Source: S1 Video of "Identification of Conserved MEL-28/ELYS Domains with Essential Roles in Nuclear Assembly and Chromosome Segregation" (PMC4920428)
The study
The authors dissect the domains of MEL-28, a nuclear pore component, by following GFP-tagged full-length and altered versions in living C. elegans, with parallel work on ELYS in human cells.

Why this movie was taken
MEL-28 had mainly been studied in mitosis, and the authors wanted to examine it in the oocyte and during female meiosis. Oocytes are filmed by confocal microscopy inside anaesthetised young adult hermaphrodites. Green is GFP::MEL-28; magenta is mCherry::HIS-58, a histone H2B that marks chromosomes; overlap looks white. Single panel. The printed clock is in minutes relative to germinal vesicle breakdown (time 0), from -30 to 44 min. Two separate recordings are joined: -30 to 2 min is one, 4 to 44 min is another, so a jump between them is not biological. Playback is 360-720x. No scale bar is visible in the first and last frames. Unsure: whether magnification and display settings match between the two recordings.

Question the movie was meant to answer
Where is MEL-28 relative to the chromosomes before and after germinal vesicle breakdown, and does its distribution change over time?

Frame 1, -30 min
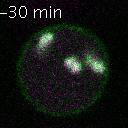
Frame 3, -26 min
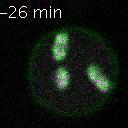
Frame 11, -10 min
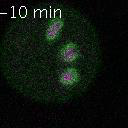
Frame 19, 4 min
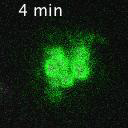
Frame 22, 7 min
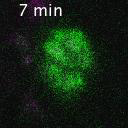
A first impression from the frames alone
MEL-28 leaves the envelope rim minutes before the nucleus becomes leaky. Seen: the MEL-28 rim fades until by about -12 min it no longer exceeds the nucleoplasm, while nucleoplasmic MEL-28 rises. The nucleus keeps a sharp round edge and still holds its free-histone haze until about -6 min. Established: in C. elegans zygotes MEL-28 leaves pores in early prophase before the barrier fails. Inference: the oocyte probably has a separate early step that releases MEL-28 from pores without opening the barrier. Either pores work for several minutes with little MEL-28, or only a mobile share leaves. Rim loss is seen again before pronuclear envelopes vanish (about 36-39 min), so the order may be shared by meiosis and mitosis.

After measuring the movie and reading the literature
Pore protein leaves oocyte nucleus before it leaks
In the one worm oocyte filmed, most of the pore protein MEL-28 drains from the nuclear edge while its level inside rises, and only minutes later does the nucleus lose its free histone, an order already reported for the fertilised worm egg.

What cannot be tested comes first: this is one oocyte, in single planes, with no second nucleoporin, transport reporter or perturbation.

Within that limit the observation is real. GFP::MEL-28 begins as a clear ring around the germinal vesicle and ends as an even haze. Rim excess over nucleoplasm falls from 15.2±0.8 display units at -30 min to zero at -14, while nucleoplasmic signal rises about 50%. Bleaching cannot produce opposite trends in one channel, and radius and edge sharpness are largely stable. The decline is under way by -28 min, earlier than the first reader said.

Free histone fades throughout, but so do the chromosomes. Their ratio is flat until -6 and collapses at -4 and -2. The haze also follows one exponential until -8 and then falls to 0.42 of expectation at -4. A fit to later frames alone finds a 16% deficit at -6, so leakage begins somewhere between -8 and -4. GFP::MEL-28 is still nuclear then.

The order is firm for the bulk of the protein in this oocyte: half of the rim is gone by about -23 to -20 under both shape models, and half of the histone haze between -6 and -4. Completeness is not firm. At -12 one model leaves 19% of the rim [6-30%] and the other 39% [26-52%], and 7 of 9 sectors still show slight excess. 'Only a mobile share leaves' stays open, and nothing shows that pores work without MEL-28.

Rim loss recurs in 4 of 4 measured blastomere nuclei in two mitotic movies. In 3 of 4 it is complete before the nucleus contracts; S3 AB shrinks while its rim is still fading. These movies carry no leakage marker, so they do not test the barrier. In S1 the late pronuclei lose their ring before their outline, judged by eye.

The source paper already says MEL-28 gradually moves away from the envelope in -3 and -2 oocytes and, in embryos, leaves before complete breakdown. Fig 1A prints the decline and its '-2' panel is visibly movie frame 1. The nearest paper, PMC10355831, shows the same order in the zygote with better markers. Free-histone leakage is an established oocyte marker (PMC11042349).

What remains new is a timed order in one meiotic oocyte. Early release as in the zygote is about 75% likely for this cell; a distinct slow oocyte step, about 25%. The mechanism is untested. More oocytes in z-stacks, with NUP98 and inner-ring markers, would decide.

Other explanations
(a) Bleaching alone: rejected for the net change, because nucleoplasmic GFP rises about 50% while rim falls; bleaching may enlarge the rim loss, and GFP bleaching could not be measured separately. 0.03.
(b) Focus drift: frame noise is present (2.5 at -22 then 5.5 at -20), but radius and edge sharpness are largely stable; no z-stack to exclude it. 0.07.
(c) Rim masked by rising nucleoplasm: partly true. Absolute rim falls from 30 to about 20, so loss is real, but a remnant of up to a third or more could be hidden. 0.15 that half or more remains at -12.
(d) Barrier already altered before -8 for probes other than free histone, or histone haze not a pure leakage marker: not excluded. PMC11042349 uses this marker for breakdown in oocytes. 0.1.
(e) Independent import or synthesis fills the nucleoplasm while rim protein is lost by another route: not tested.

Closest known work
NEAREST: PMC10355831 (opened, passages). C. elegans zygote, n = 6 embryos per quantified set: MEL-28 leaves the envelope before PLK-1 arrival, NUP98 loss and barrier rupture. Same protein and order. LEFT AS NEW: only that one oocyte in meiotic maturation shows the same order, over a longer time.
PMC4920428 (source, opened): oocyte rim loss described, not timed against leakage.
PMC11042349 (opened, passages): leakage of non-chromosomal mCherry::histone marks oocyte breakdown; no MEL-28 in the passages returned.
PMC7028370 (opened, passages): starfish oocytes; peripheral pore parts go and small dextrans enter before rupture.
PMC11312516 (opened, passages): PLK-1 promotes oocyte envelope breakdown; pores not followed in the passages returned.
PMC5094371: not in the open collection.

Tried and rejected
First rim integral, with the edge set by red half-maximum, left 35% at -12 to -8; replaced by two shape models, whose disagreement is reported. Raw histone haze alone rejected as a leak measure because it halves by fading; normalised by chromosomes and checked against exponential fits. The earlier statement that leakage starts strictly after -6 is withdrawn: the late-window fit puts a 16% deficit at -6. The earlier statement that S3 looks the same as S9 is narrowed: S3 AB shrinks while its rim fades. S9 rim first returned NaN through a bin error, redone in a check. Pronuclear values for frames 52-53 merged two nuclei and are not used, so order in the pronuclei is only visual. DIC texture gave no breakdown time.

